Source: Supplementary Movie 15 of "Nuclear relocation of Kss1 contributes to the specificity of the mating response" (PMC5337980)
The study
The author uses time-lapse fluorescence microscopy of living budding yeast (Saccharomyces cerevisiae, W303 background) to study where the MAP kinase Kss1 is found in the cell, and how this bears on the response to mating pheromone (α-factor).

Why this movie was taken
It characterises an engineered Kss1 allele with two nuclear localization sequences added upstream of its coding sequence (2xNLS-Kss1-YFP, strain ySP481). Three panels show the same field: left, brightfield; middle, CFP-tagged histone (cyan), which marks nuclei; right, YFP-tagged Kss1 (yellow), displayed over intensities 100-3500. α-factor (1 µM final) is added at time 0. The printed clock runs from -3 to +14 min over 18 frames, so about 1 min per frame. Cells sit on the bottom of a coated well at 30 °C and were imaged with a 40X oil objective on an epifluorescence microscope. No scale bar is visible in the frames supplied.

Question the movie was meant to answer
How is this Kss1 allele distributed within the cells before and after pheromone addition, and does that distribution change over time?

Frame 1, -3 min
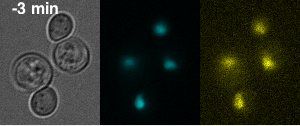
Kss1 is a MAP kinase of the yeast mating pathway. α-Factor binds the receptor Ste2 and frees Gβγ, which recruits the scaffold Ste5 and starts the cascade Ste20, Ste11, Ste7; Ste7 then phosphorylates Kss1 and its relative Fus3. From other work, inactive Kss1 helps repress the transcription factor Ste12, together with Dig1 and Dig2, whereas active Kss1 helps relieve that repression. Where Kss1 sits therefore matters: it must meet Ste7 to be activated and Ste12 to act on genes. Here two added NLSs should recruit importins and bias Kss1 towards nuclear entry, so the experiment asks whether pheromone can still shift its distribution.

Before pheromone, this allele is already strongly nuclear. In all four cell bodies Kss1-YFP is concentrated over the histone-marked chromatin, with only weak cytoplasmic signal, most evident as a haze in the large left-hand cell. That cell's nucleus looks blurred in both fluorescence channels, probably from focus, so its dimness need not mean less Kss1. The cells appear to be two mother-daughter pairs, each body with its own nucleus, suggesting that nuclear division is complete. None shows an obvious mating projection, as expected before stimulation.

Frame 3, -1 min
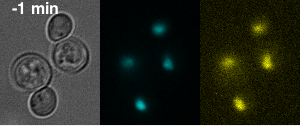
Kss1 stays at its pre-stimulus steady state: over these two minutes it remains concentrated in all four nuclei, with no net shift towards the cytoplasm. The large left-hand cell keeps its faint cytoplasmic haze, so a minor pool persists outside the nucleus there. A steady ratio need not mean that the molecules are immobile; NLS-driven import is probably balanced by some export or leakage, with retention by nuclear partners such as Ste12 possibly contributing.

The nuclei themselves do move. The lower daughter's elongated chromatin tilts and compacts, while that of the right-hand mother changes from broad to taller, and Kss1-YFP follows the histone each time. This shared motion strengthens the case that Kss1 is inside the nucleus rather than in a nearby structure. Cytoplasmic microtubules pulling on the spindle pole body probably turn or deform these nuclei, although tilting through the focal plane could contribute. Such reshaping before α-factor is part of the baseline, not a pheromone response.

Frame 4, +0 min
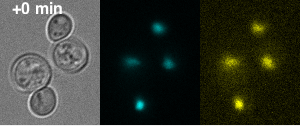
Pheromone is added at this time point, but Kss1 has not visibly redistributed: Kss1-YFP still coincides with histone in all four nuclei, and the weak cytoplasmic haze in the large left-hand mother persists. That does not show the pathway is silent. At 1 µM, well above the nanomolar affinity of Ste2 known from other work, α-factor should soon occupy most receptors, and Gβγ release and Ste5 recruitment can follow within about a minute. Neither step is reported here, and this frame may fall too close to the addition to capture any effect on Kss1.

The nuclei keep changing shape as they did before stimulation. Chromatin in the left-hand mother is now more elongated, while the lower daughter's and right-hand mother's are rounder; Kss1 broadly follows. This probably continues the baseline nuclear movement, perhaps with slight focal changes, so it should not be read as a response to pheromone.

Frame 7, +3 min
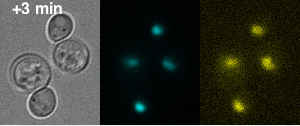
Kss1 remains nuclear through the first three minutes of pheromone exposure: in all four cells Kss1-YFP still peaks over the histone, and no cytoplasm gains signal. This is already a difference from Kss1 without added NLSs: in the study's companion wild-type movie, nuclear Kss1-YFP has fallen by roughly a quarter to a third by +3 min. Here the lower daughter's Kss1 dims by about a fifth from a brief peak at 0 min, but only to its level before pheromone, so it need not mean export. The upper daughter's Kss1 holds steady while its chromatin becomes smaller and brighter with little change in total, by compaction or sharper focus.

Nothing here reports signalling, but the wild-type relocation shows that it can act on Kss1 this early. If activation loosens Kss1's hold on nuclear partners such as Ste12, importins binding the added NLSs could quickly return the freed molecules.

In the right-hand mother, chromatin becomes an oblique band while Kss1 fills a rounder area reaching further toward the cell centre, as it did before pheromone. Kss1 probably also occupies histone-poor nucleoplasm or the nucleolus. No cell has formed a mating projection, as expected this early.

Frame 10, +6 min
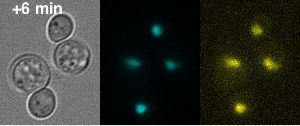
Kss1 still shows no net exit from the nucleus: six minutes into pheromone, Kss1-YFP peaks over histone in all four cells, and the haze in the left-hand mother's cytoplasm has not grown. In other work at this dose, a Fus3/Kss1 activity sensor left G1 nuclei within 3 to 4 minutes, so timing alone no longer explains the stability; about a sixth of cells did not respond, mainly around S phase [PMC4521377]. NLS-driven re-import may be outpacing any release, but unresponsive cells would look the same, and no activity reporter is present here.

The left-hand mother's nucleus brightens at +5 min, Kss1 by about a quarter and histone by nearly a fifth. The shared gain points mainly to the nucleus coming into focus, not a burst of import. The lower daughter's chromatin flattens at +5 min and rounds up by +6 min, and its Kss1 is again compact and bright, so its earlier dimming was reversible and not bleaching.

The right-hand mother's Kss1 now stretches and tapers with its chromatin but still reaches further toward the cell centre, as in every frame since the start. That constancy favours a histone-poor part of the nucleus over movement between exposures, although a local optical offset is possible. No projection is evident.

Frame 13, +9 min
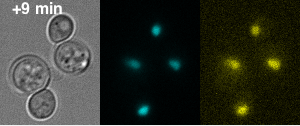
Kss1 keeps its nuclear steady state through nine minutes of pheromone: Kss1-YFP still peaks over histone in all four cells, with no cytoplasmic gain. The left-hand mother's nuclear signal slips back by about a tenth from its +5 to +7 min high, yet stays at or above its starting level, so this is neither bleaching nor clear export. If the cells are signalling, any freed Kss1 is probably re-imported, or held by other nuclear contacts, before it can accumulate outside.

In the lower daughter, Kss1 spreads into a lobe beyond compact chromatin at +7 and +8 min, then gathers again by +9 min as the chromatin becomes a tilted oval. Kss1 may have filled histone-poor nucleoplasm; the quick return argues against lasting export. The right-hand mother's nucleus becomes compact and moves toward the cell edge by +8 min, Kss1 moving with histone, then starts back.

Both mothers change at the surface. A faint rounded outgrowth, a mere trace before pheromone, has enlarged where the left-hand mother faces the other, and a bright refractile body has grown at the right-hand mother's edge, the side its nucleus moved toward. They are probably small buds out of focus, though only weakly resolved. If so, the mothers may have passed Start, when pheromone signalling is weakened. No mating projection is evident.

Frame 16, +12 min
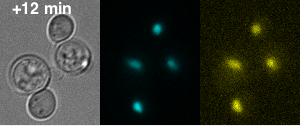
Kss1 stays confined to the nucleus through twelve minutes of pheromone, even as one nucleus moves. In the lower daughter, chromatin rounds up by +11 min, then over the next minute swings its long axis the other way and shifts sideways and slightly toward the mother. Kss1-YFP makes the same move and leaves no visible pool behind, as expected for a protein carried within the nuclear envelope. Microtubule forces on the spindle pole body probably drive this, but similar turning occurred before α-factor, so it need not reflect polarisation toward pheromone.

The right-hand mother's chromatin narrows and dims, and its Kss1 peak weakens too. An export-driven loss should spare the histone, so tilt or focus is the likelier cause. The left-hand mother's haze has not clearly grown. If the pathway is active, NLS-driven import is still masking any release, but without an activity reporter or a visible projection, response remains unconfirmed.

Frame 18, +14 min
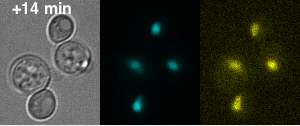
Kss1 ends the movie as it began: after fourteen minutes of pheromone it remains concentrated in all four nuclei, with nuclear intensity within about 15% of the pre-pheromone mean in each cell and no cytoplasmic gain. In the lower daughter, the chromatin reverses its tilt by +13 min, then tapers toward the neck with the mother by +14 min, and Kss1-YFP extends into the same taper. Microtubules pulling on the spindle pole body could draw out such a tip; alternatively, the nucleus may be moulded around the round, probably vacuolar, compartment that has come back into view beside it.

The right-hand mother's Kss1 becomes compact and bright again as its chromatin broadens, supporting tilt or focus as the cause of the earlier weakening. A faint dark outline now lies outside the wall next to its refractile body, strengthening the guess that this mother carries a small, out-of-focus bud.

The added NLSs therefore probably keep the steady state nuclear, although exchange could continue underneath. In the companion movie, Kss1 without them still shows reduced nuclear signal at this time, so the difference fits the NLSs overriding relocation. With no projection or activity reporter, this movie still cannot show whether these four cells responded.

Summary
Kss1 is a MAP kinase of the mating pathway: α-factor activates Ste2, Gβγ recruits Ste5, and the cascade through Ste7 phosphorylates Kss1. From other work, inactive Kss1 helps repress Ste12 in the nucleus, whereas active Kss1 helps relieve that repression. In this allele, two added NLSs should favour importin-driven entry. Kss1-YFP was already concentrated over histone in all four cell bodies from -3 to 0 min, with a weak haze outside the nuclei, easiest to see in the large left-hand mother. After pheromone at 0 min, it remained nuclear at +6, +9 and +14 min, ending within about 15% of each cell's starting nuclear intensity, and the haze did not grow. Brief dimming reversed or accompanied changes in the histone signal, so nuclear movement or focus explains it better than export. Nuclei moved and changed shape before and after pheromone, carrying Kss1 with them. Strong import probably balances any exit, perhaps helped by nuclear binding, but the movie cannot separate exchange from retention. No cell formed an evident mating projection by +14 min; both mothers probably carried small, out-of-focus buds.

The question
The movie clearly answers where this allele sits: Kss1-YFP is predominantly nuclear before pheromone (-3 to 0 min) and stays so afterwards (+6, +9 and +14 min), with no sustained change in distribution. The companion movie of Kss1 without added NLSs supplies the contrast: there, nuclear Kss1-YFP fell by roughly a quarter to a third by +3 min and stayed below its starting level. Together they suggest that the NLSs override pheromone-induced relocation. The answer remains partial because there are just four cell bodies here and nothing reports signalling, so unresponsive cells would look the same. In other work, about a sixth of cells failed to respond at this dose, mainly in S phase [PMC4521377], so the probable buds matter; yet budded cells in the wild-type movie still lost nuclear Kss1. Nuclear-to-cytoplasmic ratios across many cells of both strains, with an activity sensor, would settle this.

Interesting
First, the lower daughter's nucleus shifts away from the neck by +9 min, jumps back by about a fifth of the cell's width between +11 and +12 min, and tapers toward the neck by +14 min. The movement is clear; its cause is not. Microtubules may be pulling the spindle pole body, or the vacuole may be moulding the nucleus. Imaging a spindle pole marker and a vacuolar membrane marker, with and without nocodazole and α-factor, would test this.

Second, a faint rounded outgrowth enlarges at the left-hand mother's edge from before pheromone onward, and a refractile body, later with a dark outline beyond the wall, grows at the right-hand mother's edge from about +4 min. Small buds out of the focal plane are the likeliest reading, with moderate confidence; early projections are less likely, at least on the left, where growth began before α-factor. Z-stacks and a septin or Whi5 marker would tell. By contrast, the round, probably vacuolar compartments in both daughters come and go between frames, so focus explains them better than fusion or growth.

Third, in the right-hand mother Kss1 reaches further toward the cell centre than chromatin in every frame, although the offset shrinks late. It may occupy histone-poor nucleoplasm or the nucleolus, but an optical offset is not excluded. A nucleolar marker and confocal imaging would distinguish these.

